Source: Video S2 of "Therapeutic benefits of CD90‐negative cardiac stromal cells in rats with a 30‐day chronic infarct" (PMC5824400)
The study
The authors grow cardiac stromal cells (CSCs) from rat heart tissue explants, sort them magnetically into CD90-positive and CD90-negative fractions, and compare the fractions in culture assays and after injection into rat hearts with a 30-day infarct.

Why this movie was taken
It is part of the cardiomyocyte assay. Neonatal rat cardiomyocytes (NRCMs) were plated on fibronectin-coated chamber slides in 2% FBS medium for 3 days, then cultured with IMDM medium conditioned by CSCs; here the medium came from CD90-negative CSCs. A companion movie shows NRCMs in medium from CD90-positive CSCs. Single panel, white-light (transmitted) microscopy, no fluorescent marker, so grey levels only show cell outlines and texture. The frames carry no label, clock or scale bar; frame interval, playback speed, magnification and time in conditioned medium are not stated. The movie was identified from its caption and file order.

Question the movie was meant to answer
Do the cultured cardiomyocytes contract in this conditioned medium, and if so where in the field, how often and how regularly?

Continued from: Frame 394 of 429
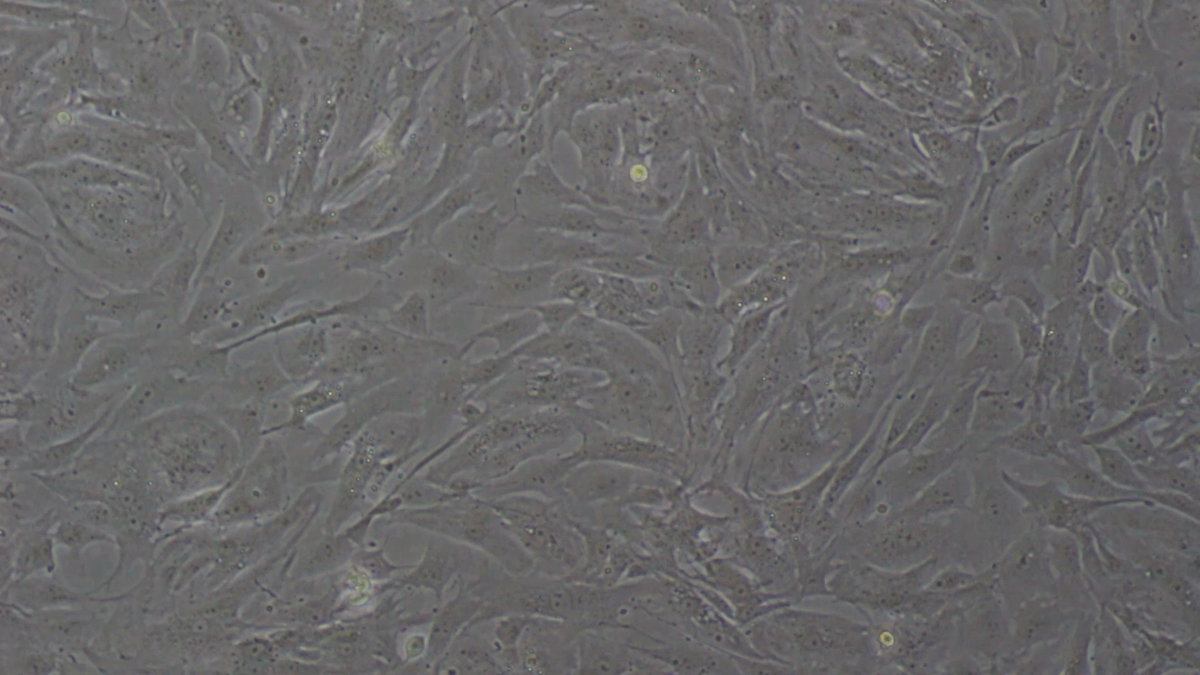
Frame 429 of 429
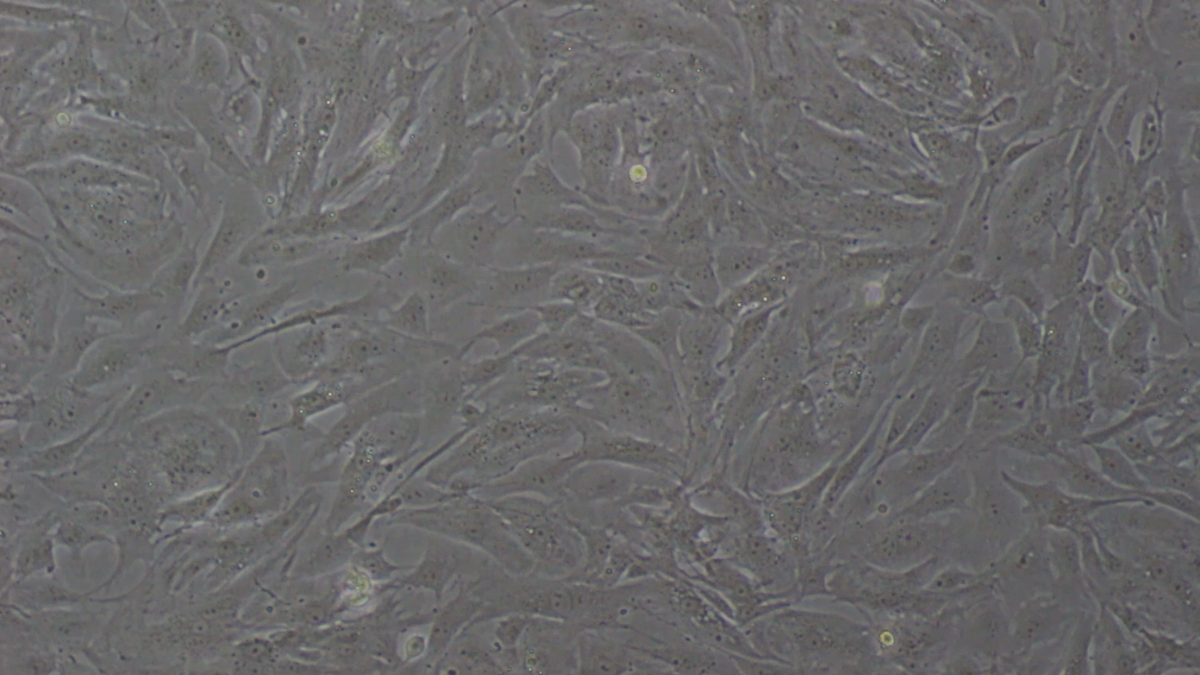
The sheet beats once more before the movie ends. Its upstroke comes near frame 413, about 31.6 frames after the last, it half-relaxes near frame 420, and the cells are at rest in the final frames. For this field the answer is therefore regular contraction: thirteen upstrokes, plus the relaxation of one beat already under way at the start, at a mean interval of 32.0 frames with a spread of about 1%. The moving patches are spread over roughly half of the field and are separated by broad cells that stay still. The strongest shortening is in the crowded bright cluster and the cells around it, while the compact granular cell takes almost no part.

The round body ends about half a width from where it was, rocking strongly every five or six frames on the way. That is about six times the beat frequency, so medium movement or vibration remains the better explanation.

The myocytes are thus excitable, coupled and able to shorten in this medium. This field alone cannot show that CD90-negative secretions cause or improve the beating.

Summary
Neonatal cardiomyocytes beat when depolarisation lets calcium in, released calcium shortens the sarcomeres, and gap junctions carry the signal onward. In frames 1-429 (real time unknown) this nearly confluent sheet does so regularly. The movie opens as one contraction relaxes, and thirteen more follow, with upstrokes near frames 28, 61, 93, 126, 158, 190, 222, 254, 286, 318, 350, 381 and 413. Shortening develops in two or three frames, lasts about seven at half height, then the cells rest until the next beat. The strokes are only one or two pixels, so sparsely sampled stills look motionless.

Contraction is patchy but shared. A crowded cluster of bright cells moves most; spindle cells, an elongated granule-rich cell and distant radiating groups move with it, while broad, pale cells stay still and a compact granular cell barely moves. Stroke size stays constant and no contracture develops.

A round body, probably a dead or loose cell or debris, drifts about two of its widths and rocks about every five frames. It does so through rest and contraction alike, so it does not report the beat.

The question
Yes, the cultured cells contract in this medium. Where: in many patches over roughly half of the field, strongest in the crowded bright cluster near the lower end of the spindle bundle. How often: every 32.0 frames on average; if the file plays at 25-30 frames per second, which is not stated, about 47-56 beats per minute, against 129 in one other neonatal rat study (PMC3440323). How regularly: the interval varies by about 1%, shortening slightly from 32.4 to 31.6 frames, with no dropped beat, and all patches start within about a frame of each other. Strokes in opposing directions beside still cells, gone between beats, rule out dish movement.

In the companion field, in medium from CD90-positive cells, the same kind of displacement measurement shows no repeating contraction, though it would have picked up a stroke of a third of a pixel in the patch tested. The two movies thus differ in the direction of better contraction with CD90-negative medium. They are one field each, without an unconditioned control here, so they cannot establish cause. Myocyte identity, calcium and voltage are not measured.

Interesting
First, separated patches beat together although still cells lie between them. Gap-junction coupling, perhaps partly through fibroblasts or through thin myocytes not resolved here, is my favoured explanation; mechanical pull alone is less likely. Confidence is moderate to high for coupling, low for the route. Staining for troponin, vimentin and connexin-43, with voltage imaging and a gap-junction blocker, would test it.

Second, onset is repeatably a fraction of a frame earlier around the crowded cluster and toward its side of the field. This may mark a pacemaking site nearby, but local stiffness or loading could shift the apparent onset. Confidence is low. Faster timed imaging with a calcium or voltage dye would locate the first cell to fire.

Third, appearance misleads about identity: the compact granular cell hardly moves while some spindle cells shift strongly. It may be a stressed or non-myocyte cell, and the spindles may be slender myocytes or fibroblasts tugged by them. Confidence is moderate for the movement, low for identity. Mapping displacement and then staining the same field for troponin would separate active shortening from passive pull.

